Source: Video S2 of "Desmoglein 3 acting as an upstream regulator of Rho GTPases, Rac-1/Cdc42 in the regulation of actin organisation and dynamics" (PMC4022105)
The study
The authors raise or lower the level of Dsg3 in cultured human epithelial cells and examine the actin cytoskeleton, cell junctions, Rho-family GTPases and cell behaviour, using fixed-cell staining, biochemistry and live imaging.

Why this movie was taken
It shows live cells of the A431 line (human vulval squamous carcinoma), which normally has low Dsg3. These are clone C7, selected from A431 cells transduced with human Dsg3 because it has the highest Dsg3 level. A companion movie shows the empty-vector control cells. The cells were plated in an uncoated culture dish 3 h before imaging, and no drug is mentioned. Single panel, greyscale; it looks like phase contrast, with no fluorescent marker. 100 frames, stated as 1 min apart and about 1.5 h in total (the two figures agree only roughly). No clock or scale bar is visible in the frames seen, and the scale is not given.

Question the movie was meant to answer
How do the edges and shapes of these cells behave over time, and do the cells change position?

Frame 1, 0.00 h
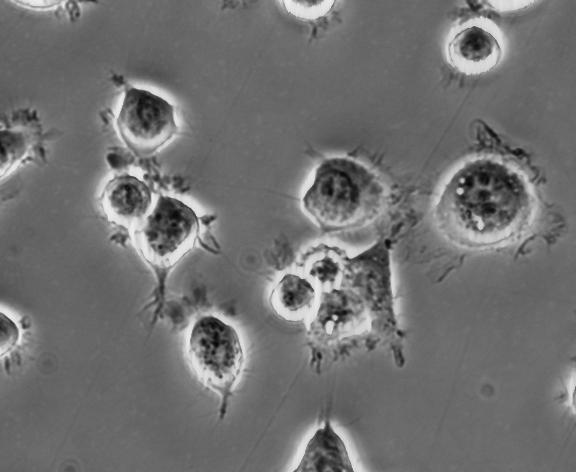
These A431 carcinoma cells are three hours into settling on bare plastic, and most are attached but only partly spread. Many bodies are still thick and rounded, hence their bright phase halos, while a few, such as the angular cell in the central cluster and the broad cell to its right, have flattened further. Spreading depends on actin: in other cells, Rac1 and Arp2/3 drive branched actin that pushes out lamellipodia, Cdc42 and formins favour filopodia, and RhoA with myosin II contracts the cortex and retracts the rear. Integrins hold the edge down on matrix that here must come from serum or the cells themselves.

Dsg3 is a desmosomal cadherin, normally linked through plakoglobin and plakophilins to keratin. Clone C7 carries it in excess, so the movie asks whether it also alters the actin-driven edge, even where cells have no neighbour. That is plausible: its relative Dsg2 limits the spreading of single A431 cells without any cell contact (PMC8225821).

Already the cells bear dark, folded protrusions, probably ruffles or small lamellipodia, clustered on parts of their margins. One cell in the left-hand group has a branched tail, and finer spikes elsewhere could be filopodia or retraction fibres left by withdrawal; the long straight lines crossing open dish look more like scratches than cell fibres. Several cells touch, but phase contrast cannot show whether desmosomes join them. A single frame cannot show which edges are advancing.

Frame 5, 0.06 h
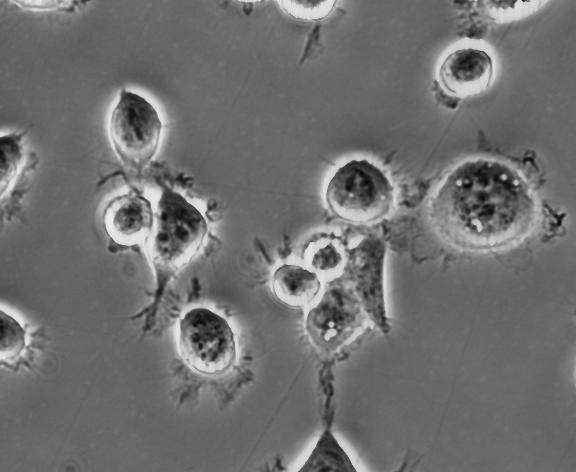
These cells are rebuilding their edges within minutes, with extension and withdrawal running side by side rather than steady spreading. The solitary cell below the left-hand group loses its tail and rounds up, then puts out a ruffled fringe on that same side. The upper cell of the central cluster draws in its flattened margin, and its angular neighbour shortens its lower foot. Such speed suits rapid actin assembly, probably Rac1- and Arp2/3-driven, opposed by myosin II contraction on still weak adhesions.

Protrusions also meet: the lower cell of the cluster and the pointed cell beneath it extend toward each other and form a bridge within about two minutes, though this does not prove adhesion. The round cell at upper right shifts its whole body toward a newly formed ruffle.

Without the control cells, none of this can be assigned to Dsg3.

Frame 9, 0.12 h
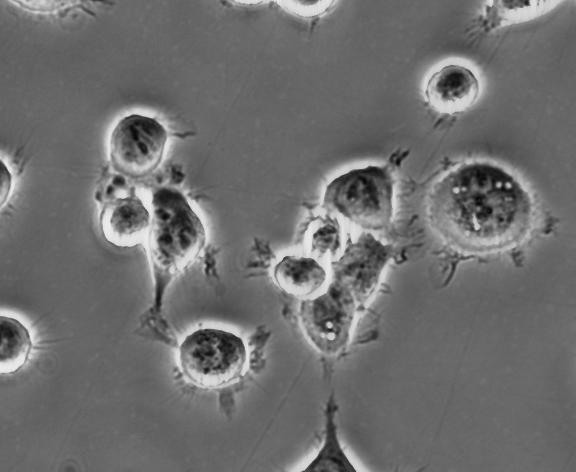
Protrusion sites keep shifting around these cells, so attachment is still being negotiated and polarity is unstable. The solitary cell gathers scattered spikes into a ruffle on its right flank while its lower fringe shrinks, and its body turns from upright to broad. The angular cell of the central cluster loses its lower foot as ruffles persist on its opposite upper corner. Spikes on the cluster's leftmost small cell fan out, then bunch into a tuft, as expected if the lamella folds back when its adhesions fail to mature.

Contacts are equally provisional. The bridge to the pointed cell thins and withdraws, leaving only a faint strand, so that meeting did not yield a firm junction. Conversely, the left-hand group's tail and a fan at the solitary cell's near corner run into one another, and it is unclear which cell owns the membrane between them. The group's upper cell meanwhile loses its pointed end and rounds toward its neighbours, probably by cortical myosin contraction.

The round cell at upper right keeps translocating, nearly half its diameter in about four minutes, behind its ruffle.

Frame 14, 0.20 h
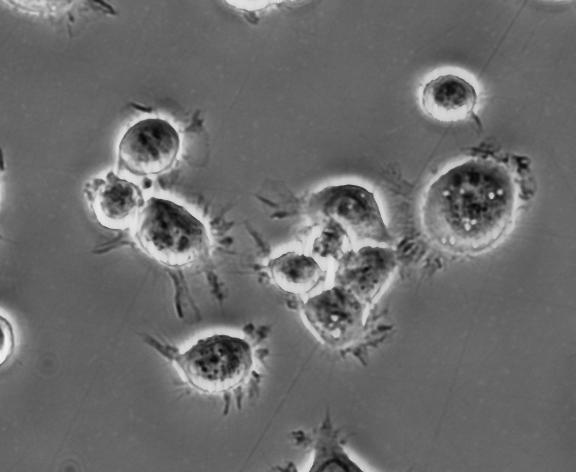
These cells keep switching which side protrudes, and tail retraction is the fastest event. In the left-hand group, the right-hand cell holds its thick tail for about a minute, then pulls it in within the next. Its body broadens and turns oblique as thin processes and flank spikes replace the tail, probably because adhesions released under myosin tension while actin assembly restarted elsewhere. The fan stays on the solitary cell after the tail leaves, then narrows to spikes, so much of that membrane belonged to the solitary cell.

The central cluster's uppermost cell spikes leftward, then loses its opposite upper corner and rounds, while the broad cell to its right becomes more compact and gathers ruffles on its upper right edge. The isolated round cell slows as its lower ruffle dwindles to a spike, suggesting that lasting displacement needs a persistent front. The small left-hand cell carries rounded knobs, possibly pressure-driven blebs, though phase contrast cannot exclude folded ruffles.

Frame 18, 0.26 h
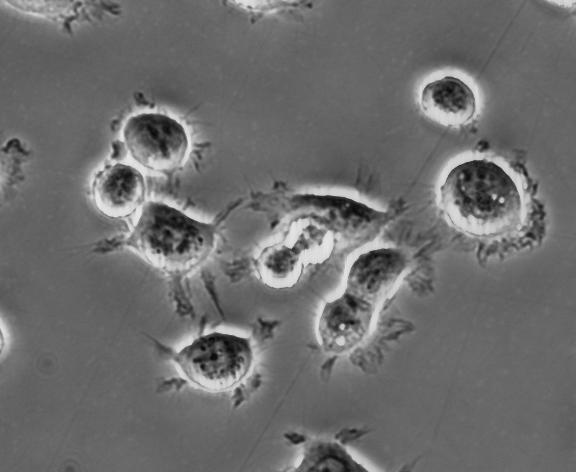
The central cluster is pulling itself into two parts, so several of its contacts were too weak, or too immature, to hold against the cells' own traction. The cleft widens over about three minutes. By the last minute, the link between the small left cell and the lower cell has parted, leaving open substrate. The uppermost cell stretches into a low crescent with a ruffled left end, while the angular and lower cells stay joined and fan out on the opposite flank. These opposing fronts probably supply the pull, with myosin contraction helping; the two small cells meanwhile round up against each other beside the crescent. Excess Dsg3 evidently does not guarantee cohesion at this stage, though junctions cannot be seen here.

The broad cell draws in its flattened left margin and rounds, concentrating ruffles on its lower right. The isolated round cell extends a foot toward it, then withdraws it within about two minutes without moving its body. The small left-hand cell loses its knobs, which fits either retracting blebs or collapsing ruffles.

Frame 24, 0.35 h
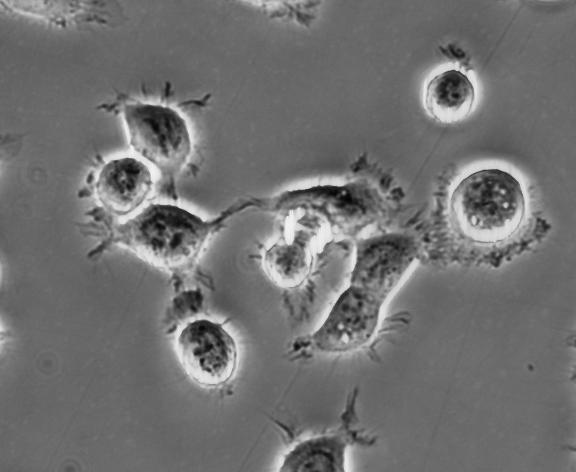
These cells are now turning their protrusions toward neighbours, and new links replace those just lost. The left-hand group's right-hand cell and the crescent had opposed thin processes. These meet within about three minutes, then sharpen into one continuous strand, suggesting that the contact bears some tension. The solitary cell drops its scattered spikes and keeps one ruffle facing the left-hand group, where the two cells' processes meet. Its body then turns upright and rounds, consistent with Rac1-type activity narrowing to one side while the cortex contracts elsewhere.

The angular and lower cells lengthen, lose most of their right-hand fan and grow a foot at the opposite lower end. The angular cell's upper end comes up against the crescent and the broad cell's expanding fringe, so the split I described was partial and is already reversing. Cadherin engagement, Dsg3 included, could stabilise these contacts, but chance encounters would look the same.

The isolated round cell switches its ruffle to the opposite side with little displacement.

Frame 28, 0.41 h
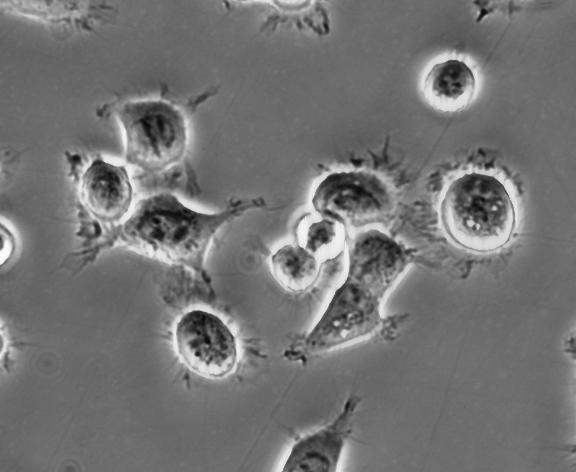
The strand joining the left-hand group to the crescent fails, so the new contact, or its hold on the membrane, could not resist the cells' contraction. The crescent shortens toward its right side while the strand still holds for about two minutes. The link then parts within a minute, and the crescent rounds into an oval and regrows spikes along its upper margin. The left-hand group's cell keeps its process, now frayed at the tip, suggesting its own substrate adhesions persist.

Other contacts are growing. The left-hand group's upper cell flattens and spreads a thin sheet toward the right-hand cell, and the broad cell drops its lower fringe while overlapping the crescent's and angular cell's fringes. The solitary cell's ruffle widens into a fan toward the group, but spikes return around its flanks, so its polarity was only briefly focused.

The isolated round cell advances about a quarter of its diameter as its ruffle disappears, then stalls, again linking displacement to an active front.

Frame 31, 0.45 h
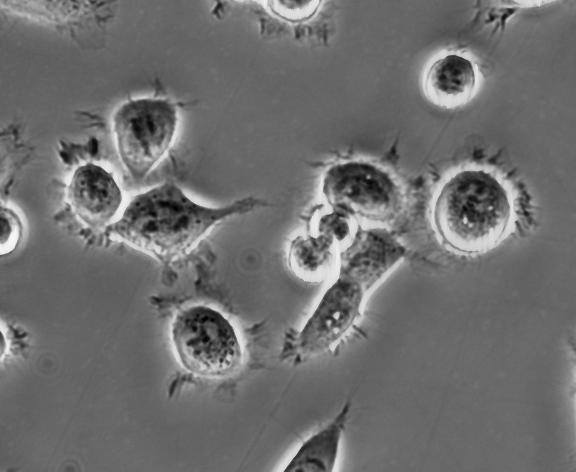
The central cluster is compacting, apparently by contraction rather than new spreading. Its two small cells shift together toward the angular and lower cells, closing most of the thin lamella-filled gap between them, while the lower cell loses its right-hand foot within about two minutes and narrows, leaving only spikes. Traction through cell contacts could draw the pair inward, as could shortening of the membrane sheet beneath them. This continues the cluster's rejoining, but whether Dsg3 holds it cannot be seen.

Elsewhere, broad contacts shrink. The left-hand group's upper cell withdraws its sheet and corner processes, becoming a teardrop pointed at the right-hand cell, as if held at one adhesive spot while its cortex contracts. The right-hand cell pulls in its lower process yet keeps its tail, and the fan facing it breaks into ragged ruffles on the solitary cell's side.

The broad cell's fringe toward the cluster recedes as ruffles strengthen on its opposite flank, perhaps contact inhibition, though such switching also occurs without contact. The isolated round cell, with only small spikes, scarcely moves.

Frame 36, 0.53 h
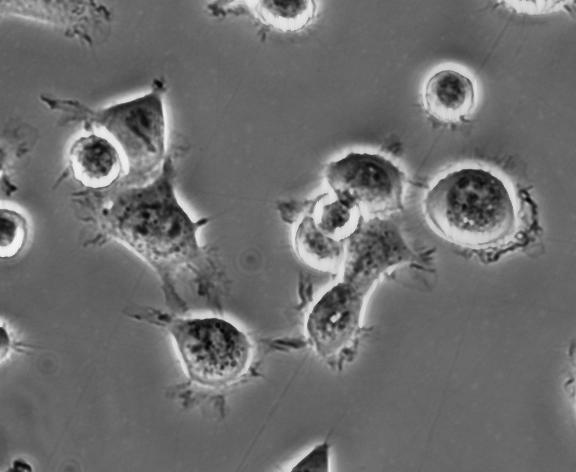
The left-hand group is redistributing its adhesion, spreading in two cells while a third rounds up. Its right-hand cell extends two processes, joined by a thin sheet, that reach the solitary cell's edge by about the third minute; its old tail lasts until the final two minutes, then shrinks to a stub. Losing the tail probably reflects myosin tension acting on the weaker adhesions once the new front held. The upper cell widens its pointed end into a broad contact with this cell and sends a long process the opposite way, so its teardrop state was brief. The left-hand cell sheds its ruffles, becomes spherical and slides against the upper cell, perhaps pulled there by contact.

The solitary cell extends a process to the cluster's lower cell, as that cell withdraws its facing foot; phase contrast cannot show whether they adhere.

The broad cell's ruffles merge into a curtain without moving its body, whereas the isolated cell advances about a third of its diameter behind a small fringe: ruffling alone does not produce travel.

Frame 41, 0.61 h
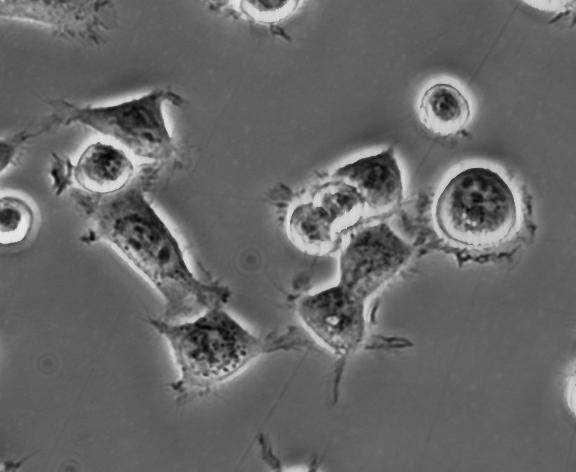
The left-hand group is shifting its adhesion toward the solitary cell. Its right-hand cell elongates as its lower sheet broadens against that neighbour, while its upper contact withdraws to thin, streaked membrane beside a widening cleft, probably because rear tension now exceeds that contact's hold. A pale patch in the front sheet shrinks over several minutes, perhaps a gap closing or a large vesicle. The solitary cell retracts its long left process to a stub in the last two to three minutes, keeping its links to neighbours on both sides.

The group's upper cell flattens sideways as its process meets one from a cell at the edge of view. The rounded cell below it gathers a spike into a ruffled tuft, so rounding has not stopped its actin assembly.

In the central cluster, the lower cell becomes angular and grows two long processes within about three minutes. The broad cell rounds but spreads a fringe to the angular cell, which weakens contact inhibition as the cause of its earlier withdrawal. The isolated cell advances about a quarter-diameter behind a small fringe.

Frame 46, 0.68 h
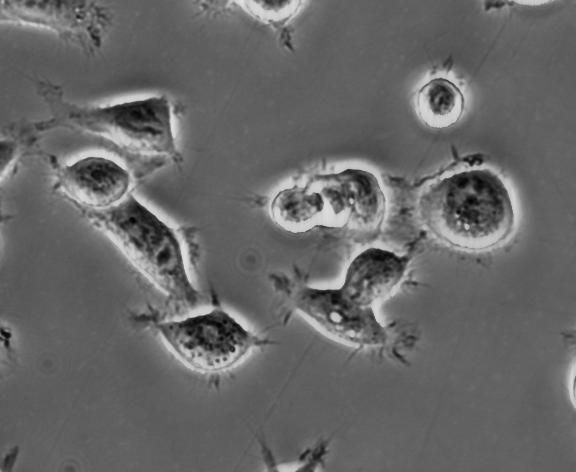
The central cluster is splitting again, along a different line. Within about two minutes the angular cell draws back its broad upper end and rounds, opening a cleft beneath the crescent, while it stays joined to the lower cell. The crescent loses its pointed corner and packs against the two small cells as a compact trio. Cortical contraction probably peels these cells apart, though thin membrane still spans part of the gap, so the separation may be incomplete. Cohesion clearly varies between contacts, whatever Dsg3 contributes.

The lower cell folds and withdraws both long processes in about three minutes, as quickly as they grew, then turns oblique between a new ruffled foot and an opposing tuft. The solitary cell's process toward it shrinks to a spike, so that link did not last.

The broad cell swaps its lower curtain for ruffles on its upper margin and spreads a thin sheet toward the trio, again arguing against simple contact inhibition. The isolated cell's ruffle flips to the opposite side, with little travel so far.

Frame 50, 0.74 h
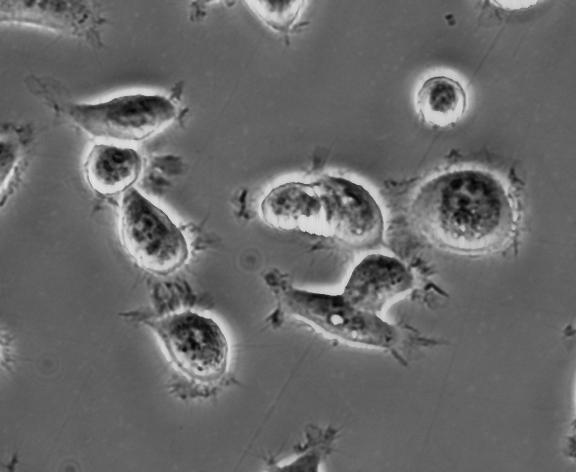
The left-hand group loses its link to the solitary cell, so the front it had just built was the weaker anchor. Within about a minute its right-hand cell pulls in the whole lower end. It then shortens into a teardrop pointed at the rounded neighbour, so I was wrong to expect the upper contact to yield first. Cortical contraction on immature adhesions probably caused this. Streaked membrane stays on the solitary cell's side and thickens into ruffles, suggesting that cell owned part of the shared sheet. Its body turns upright, with a second fringe on the opposite end.

The upper cell withdraws its lower corner and its link to the cell at the edge of view, becoming a spindle. The rounded cell shifts beneath it, with a fan of ruffles on its right flank.

The central trio packs closer, narrowing its internal cleft, while the lower cell lengthens and the angular cell regrows ruffles. The broad cell flattens outward, a rare net gain in spreading. The isolated cell loses its ruffle and stays put.

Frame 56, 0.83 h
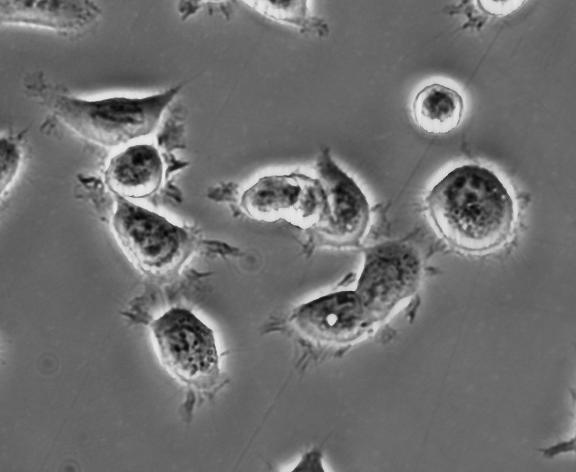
The angular and lower cells of the central cluster are turning a narrow junction into a broad one. The lower cell first gathers in its forked left foot, then loses its opposite end over the last two to three minutes and rounds into an oval. Meanwhile the angular cell flattens toward the trio and fills the notch between them. Rear contraction coupled to spreading elsewhere could do this. This pair has stayed joined through both splits, so stable adhesion is plausible, but Dsg3's share remains unknown.

The broad cell's spreading gain was brief: within about three minutes it withdraws its sheet, leaving fine threads, probably retraction fibres, and rounds.

The left-hand group's right-hand cell grows a slender process in about two minutes, which then stops lengthening and ruffles, while thin membrane again bridges to the solitary cell. The upper cell becomes a taut triangle, and the rounded cell shifts toward its ruffled flank. The isolated cell, lacking ruffles, barely moves.

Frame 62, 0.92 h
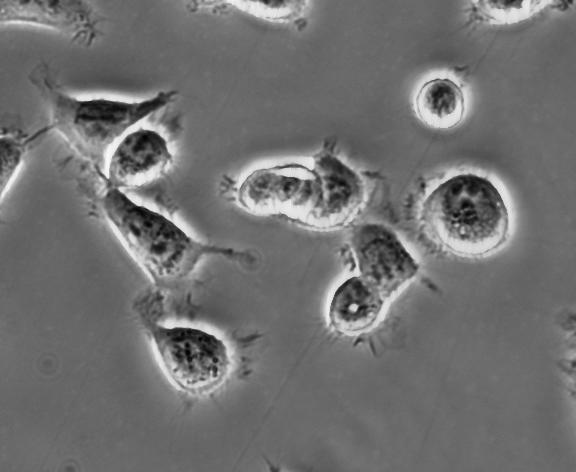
The angular and lower cells of the central cluster contract while their junction holds, so the broad contact I described was temporary and has narrowed to a neck. The lower cell's left foot folds into a small fan, then withdraws over about three minutes. Its body swings oblique and rounds up abruptly in the last minute, leaving spikes. The angular cell thickens and shrinks too. Losing substrate hold but not each other suggests cell-cell adhesion outlasts matrix adhesion here, though neither Dsg3 nor desmosomes can be seen.

In the left-hand group, the rounded cell moves up and right, and the upper cell spreads beside it to the right-hand cell's tip. A thin strand links the upper cell to its edge-of-view neighbour over the last minute or so. The right-hand cell's ragged process becomes smooth without lengthening, probably under tension. The solitary cell trades its lower foot for right-flank ruffles and becomes a teardrop, still tethered by membrane toward that neighbour.

The trio rounds as one mass; the broad cell raises new ruffles on the side facing it but shifts by less than a tenth of its diameter.

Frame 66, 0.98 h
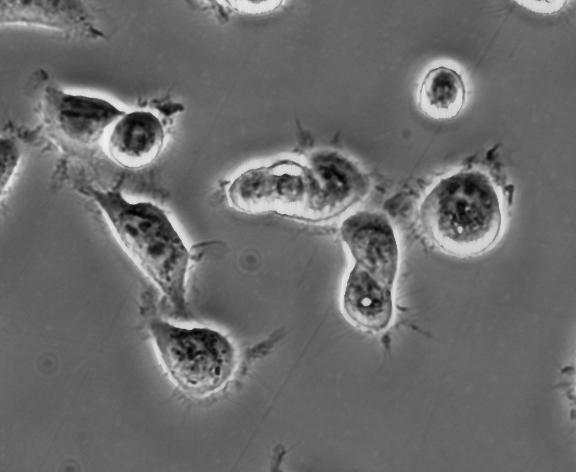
The left-hand group's right-hand cell is moving its hold back toward the solitary cell, reversing its earlier withdrawal. Its slender side process shortens over about three minutes to a stub with fine threads, probably retraction fibres, while its lower end narrows into a point reaching the solitary cell's edge. Its upper end draws away from the rounded cell, leaving only thin membrane. Myosin tension and local actin growth could redistribute adhesion this way, though contact does not prove a junction.

The upper cell loses its long right arm within about a minute and shortens; the rounded cell moves up against it beside a dark ruffled tuft whose owner is unclear. The strand to the edge-of-view cell frays into separate tufts.

In the central cluster, the lower cell swings beneath the angular cell and their neck widens again into a smooth two-lobed pair, strengthening the case for durable cohesion, by whatever cadherin. The solitary cell gathers its flank spikes into one process. The broad cell adds ruffles on its outer side with little displacement.

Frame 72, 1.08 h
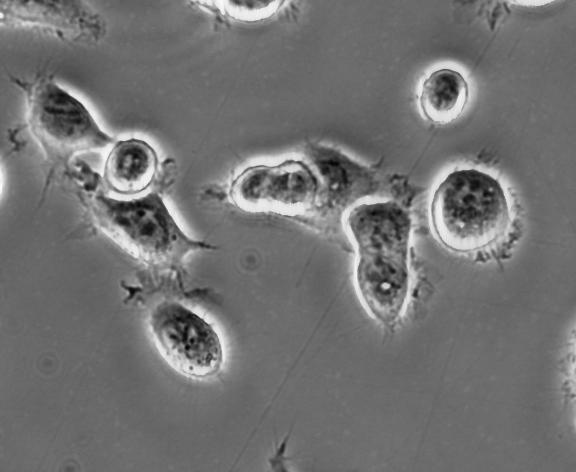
The left-hand group's right-hand cell loses its new anchor toward the solitary cell: the pointed end collapses within about a minute, so the shift of hold I described did not last. Thin ruffled membrane still spans that gap, while the solitary cell folds in its side process over about four minutes and rounds into an oval. The right-hand cell keeps its upper point until it abruptly pulls in near the end, leaving a ruffled tuft and a compact body, probably through myosin tension on weak adhesions.

The rounded cell moves steadily down by about half its diameter onto this cell while a tapering point of the upper cell still touches it. Ruffled membrane on its leading side, of uncertain owner, could pull it, as could contraction of its neighbour.

In the central cluster, the crescent flattens beside its still-thick partners. The angular and lower cells broaden together, nearly losing their waist, further evidence for durable cohesion. The broad cell's ruffles shift to its lower right flank with a slight displacement; the isolated cell stays put.

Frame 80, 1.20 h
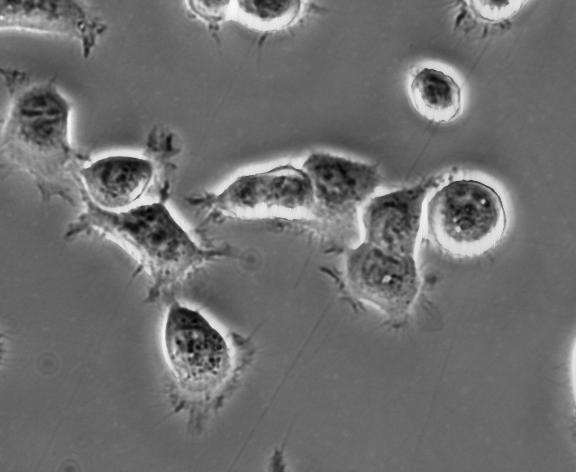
The cells of both groups are broadening their contacts, with several thick bodies beginning to flatten. In the left-hand group, the rounded cell changes from a sphere to a flat-topped dome wedged between its neighbours, as the gap beside it closes. Tension from those contacts or its own new adhesions could drive this. The right-hand cell sends a tall arm up the rounded cell's flank, continuous with its own upper corner; in the last minute the arm pulls back, leaving a frayed tuft beside the rounded cell.

The solitary cell reverses polarity: its upper fringe shrinks while a new one builds over about five minutes at the opposite end. The body becomes a teardrop still tethered by its tip, with only slight displacement, as if traction worked against that link.

In the central cluster, the angular cell closes its gap to the broad cell, meeting it first at its upper corner and then along its side. The broad cell loses its outer ruffles and rounds rather than reaching out, so the angular cell makes most of this approach; phase contrast cannot show whether a junction forms. The angular and lower cells briefly regain their waist, then the lower cell's fan folds away within about two minutes and it flattens, still joined to its partner. The two small cells taper leftward, and the isolated cell hardly moves.

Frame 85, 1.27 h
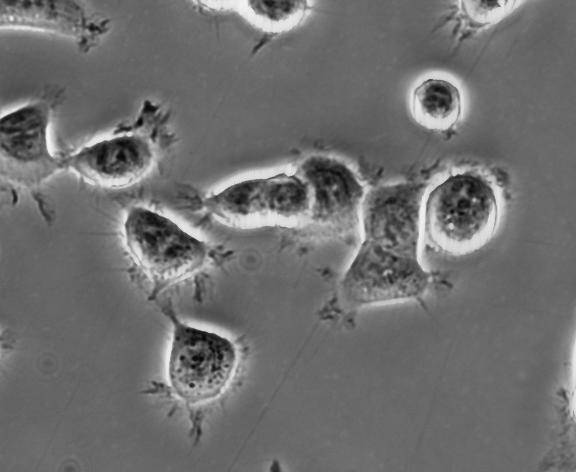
The left-hand group splits because the rounded cell's contact with the right-hand cell fails while its contact with the upper cell holds. The shared junction narrows to a thin strand over about three minutes, then parts within the next. As the upper cell shifts outward, its neck to the rounded cell stretches taut and that cell becomes a lens. Pull along this line, plus myosin contraction in the right-hand cell, probably peeled the weaker contact. The right-hand cell's tail outlasts the break by about a minute, then goes, leaving fine threads, probably retraction fibres. The ruffled tuft stays with the rounded cell and grows there after the last thread to the right-hand cell's corner disappears, so the rounded cell now makes ruffles of its own at that site.

The solitary cell draws its lower fringe into separate tufts and rounds, while its tethered tip lengthens toward the right-hand cell's lower point.

In the central cluster, the angular and lower cells form one column pressed along the side of the broad cell, a new contact that holds through this interval. The lower cell's margin straightens between two ruffled corners, as expected when cortical tension spans anchored points. The crescent thickens again, and the broad cell regains ruffles along its upper edge.

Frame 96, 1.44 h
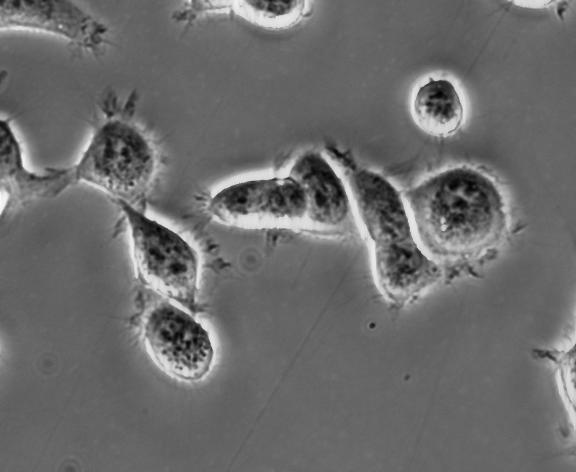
The left-hand group is closing into a chain, as two gaps close within about ten minutes. The solitary cell's tethered tip shortens and broadens, and the cell moves about half its diameter toward the right-hand cell while losing the ruffles on its opposite end. Contraction along that link probably draws it in once its free-end adhesions release, although shared membrane between the cells could also pull. The right-hand cell withdraws its side corner within a few minutes, becomes a spindle, and its upper tip reaches the rounded cell again, so last interval's break was temporary. The rounded cell, despite its name, now flattens and fans ruffles outward, and its neck to the upper cell thickens.

In the central cluster, the lower cell pulls in its left foot, collapsing its taut margin, and forms a narrow slanted column with the angular cell; their junction survives yet another contraction. The broad cell flattens beside them as its fringe spreads. The isolated cell loses its ruffle and barely moves. Dsg3's role in these rejoinings remains unseen.

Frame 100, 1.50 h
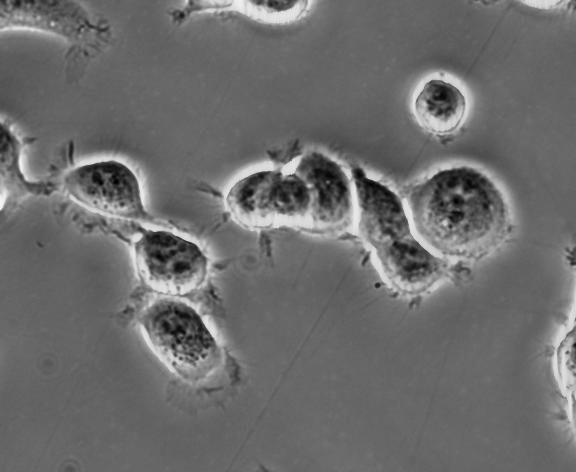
The left-hand chain stays linked as its cells contract, so its contacts now outlast much of their hold on the dish. The rounded cell loses its flattened shape and most of its upper ruffles, becomes a teardrop and shifts about half its diameter toward the upper cell's neck, mostly in the last two minutes. The right-hand cell holds its point until the final minute, then rounds, while a broad, ruffled membrane still joins the two. Myosin tension probably shortens both bodies along this link, although phase contrast cannot show a mature junction.

The solitary cell again reverses polarity: a spike at its free end becomes a ruffle, then spreads into a thin lamella within about three minutes, probably through branched actin assembly.

In the central cluster, the small cells draw in their left taper, briefly bridge to the right-hand cell, then lose that link. The angular and lower cells stay paired as the broad cell's ruffles shrink. The isolated cell makes a small ruffle without travelling.

